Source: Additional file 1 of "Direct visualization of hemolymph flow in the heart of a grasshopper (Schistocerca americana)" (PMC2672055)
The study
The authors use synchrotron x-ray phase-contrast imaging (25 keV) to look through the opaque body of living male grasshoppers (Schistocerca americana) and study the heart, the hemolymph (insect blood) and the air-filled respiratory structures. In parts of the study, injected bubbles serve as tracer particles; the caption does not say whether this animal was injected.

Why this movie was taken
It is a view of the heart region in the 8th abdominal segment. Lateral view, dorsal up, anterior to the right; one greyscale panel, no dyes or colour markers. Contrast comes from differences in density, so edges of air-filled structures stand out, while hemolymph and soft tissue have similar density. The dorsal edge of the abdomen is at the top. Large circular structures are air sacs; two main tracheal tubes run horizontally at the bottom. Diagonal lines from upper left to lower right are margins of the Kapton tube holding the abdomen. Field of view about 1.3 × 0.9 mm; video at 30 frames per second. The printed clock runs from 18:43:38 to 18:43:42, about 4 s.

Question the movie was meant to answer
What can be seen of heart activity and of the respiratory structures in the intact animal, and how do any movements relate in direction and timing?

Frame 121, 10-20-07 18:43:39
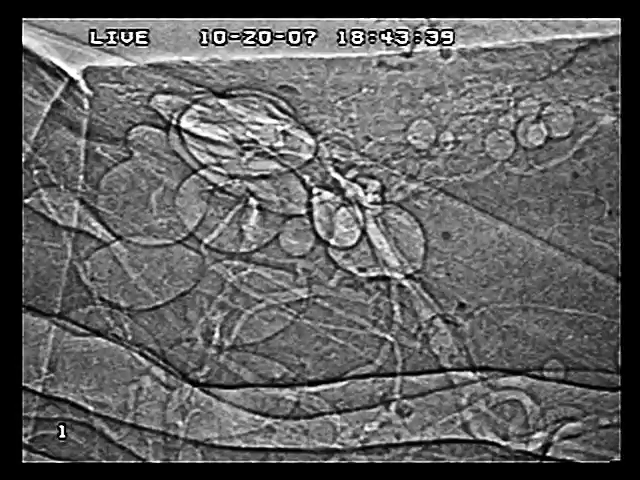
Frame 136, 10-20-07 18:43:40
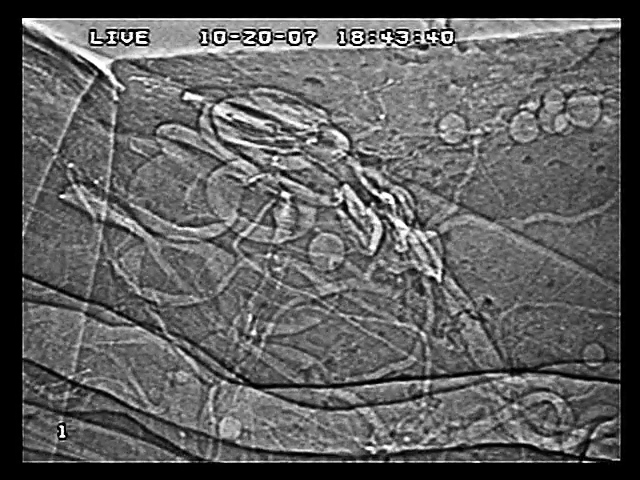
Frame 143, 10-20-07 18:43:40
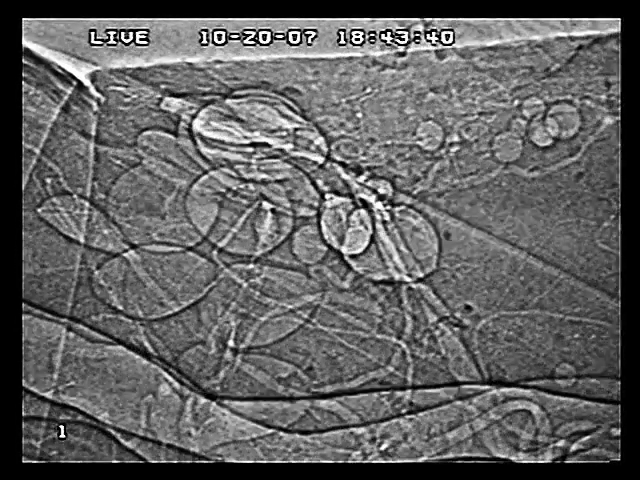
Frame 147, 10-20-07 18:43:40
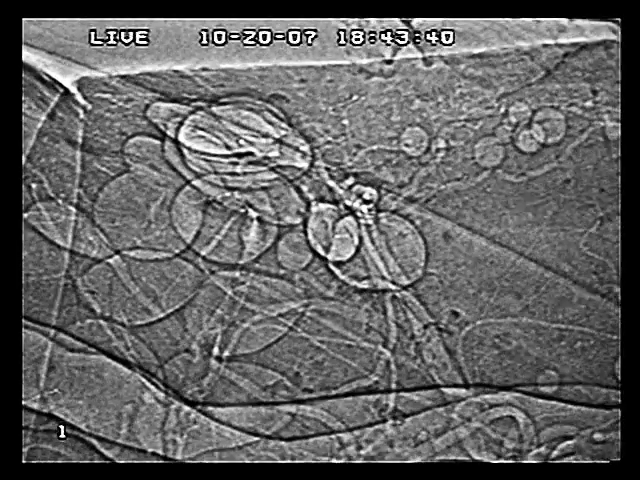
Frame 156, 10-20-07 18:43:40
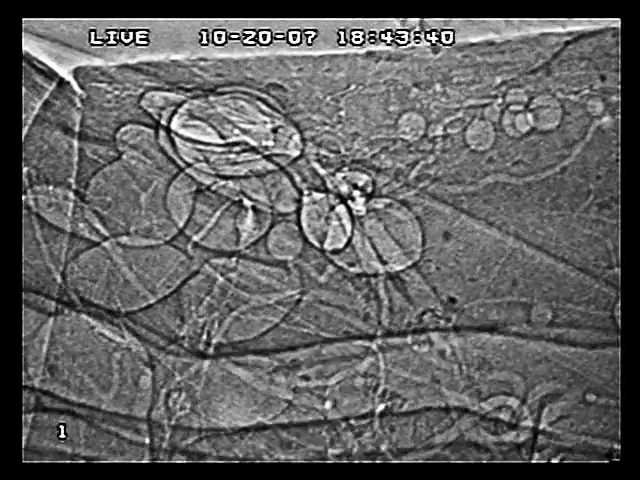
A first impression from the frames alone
The same sac leads both collapse and refilling, so one shared pressure with fixed thresholds does not explain the order. In the first full collapse the posterior spindle is already narrowed at frame 124 and forked-flat at 127, while the bulb is still partly open; the bulb is a ribbon only by 131. On refilling, the spindle has widened at 137 while the bulb is still a ribbon, and the bulb opens around 140-143. The second cycle repeats this: the spindle is flat at 176 with the bulb still outlined, and the spindle is open at 186-189 before the bulb springs open at about 189-193. If both sacs felt the same pressure and each had one fixed threshold, the sac that collapses first should reopen last. Here the bulb lags in both directions. That suggests a delay, such as a posterior-to-anterior spread of pressure, a narrower airway to the bulb (longer filling time), or different closing and opening thresholds because of wall buckling. The earlier notes treat the order mainly as compliance.

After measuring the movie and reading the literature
One air sac leads emptying and refilling
In one living grasshopper, a small air sac was fully flat before its larger neighbour and open again before it in 2 of 2 full strokes filmed, so the two were not simply following one pressure with one fixed threshold each; the start of collapse overlaps, and the cause was not tested.

The tests that would settle the cause were not possible: no pressure was recorded, the images are projections, and the airways are not traced. What can be checked is the order.

Grasshoppers ventilate by pumping the abdomen, which squeezes thin-walled air sacs. The first reader claimed that a posterior spindle-shaped sac leads a larger anterior bulb both when they empty and when they refill. If both felt one pressure and each had one threshold, the first to close should be the last to open.

In 2 of 2 full strokes, in one animal, the spindle is fully flat first and open first. Stroke 1: spindle flat by frame 126, bulb smallest at 130-133; spindle widening at 136-137, bulb outline restored at 142. Stroke 2: spindle flat at 177, bulb smallest at 182-183; spindle open by 185-186, bulb round at 193-194. Rim tracking gives bulb lags of 83 and 133 ms on closing and 187 and 280 ms on opening. The partial first stroke shows the same refilling order.

Several measurements limit this. The bulb starts to deform as the spindle's neck closes, so the start of collapse overlaps. In stroke 2 the bulb flattens partly face-on, and its rim is furthest in while it is already refilling, so edge times are not volume times. In a weak stroke both rims turn together, with no clear lag; the spindle moves about 40% and the bulb about 25% of a full stroke. The second half of the file is a slowed replay. Three other movies offered no comparable pair.

The narrow negative conclusion survives for these two strokes. A simple posterior-to-anterior wave fits poorly: an oval sac beside the spindle recovers after it, a small sac beside the bulb recovers nearly with it, and the spindle closes from its anterior neck. Late unfolding of the bulb's wall fits best, because a dent persists after the spindle has opened and the lag is absent when neither sac folds flat. Slow filling, local squeezing by moving tissue and projection all remain open.

In the parts read, the source paper mentions collapsing air sacs, not their order (Figure 3). The nearest paper opened shows uneven, travelling compression within one cricket air sac. What is left as new is the order between two neighbouring sacs, in two strokes. Pressure recording with fast tomography over many strokes would decide the cause.

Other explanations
1. Posterior-to-anterior pressure wave, about 10%. For: the posterior spindle leads. Against: the large oval just ventral to it buckles later (about 128-129; 177-178) and recovers later (about 138-142; 185-188), the more anterior small sac recovers before the bulb, and the spindle closes neck (anterior end) first. The weak stroke shows no lag.

2. Slow filling through a narrow airway, about 15% (counted in the 50% above). For: longer refilling lag. Against: airway not resolved; two-step opening of the bulb also fits unfolding.

3. Projection and rotation, about 15% as the cause of the apparent order; likely a contributor to the size of the lags. For: rim moves inward while neighbours refill in stroke 2 and the partial stroke. Against: folds and double wall contours disappear late.

4. Local squeezing by muscle, gut or body-wall displacement, about 23%. For: the body shifts 40-50 px with each stroke, and cuticle half-times of 123.1, 174.0 and 190.8 lie close to sac times (the stroke-1 return was cut off by the window). Against: adjacent sacs behave differently at the same displacement.

5. Playback artefact, under 2%: full-motion frames are distinct.

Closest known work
Nearest opened: PMC5007674 (keyword passages), tomography of an air sac in one live bell cricket. Same: compression is uneven in space and time and travels along the sac. Differs: one sac, no closing-versus-refilling order between neighbouring sacs. Left as new: the same-order closing and reopening of one sac pair in 2 of 2 strokes.
PMC2672055 (source, opened in part): mentions collapsing air sacs only.
Not opened, abstract openings only: PMC11418177 (hawkmoth tracheal pressure and x-ray video), PMC10250313 and PMC12246029 (buckling of collapsible tubes).
Searches covered titles and abstracts of open papers only, so absence of a report is weak evidence.

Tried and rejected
Automatic spindle width failed and was replaced by rim tracking plus reading by eye; neck track discarded. Areas not traced, because folds and face-on flattening make the outline ambiguous. Slowed replay rejected as independent data. Posterior-to-anterior wave rejected as sole cause. My earlier statement that the weak stroke hardly moves the bulb was too strong: scaled to a full stroke it is about 25% for the bulb against 40% for the spindle. Other movies gave no testable pair.

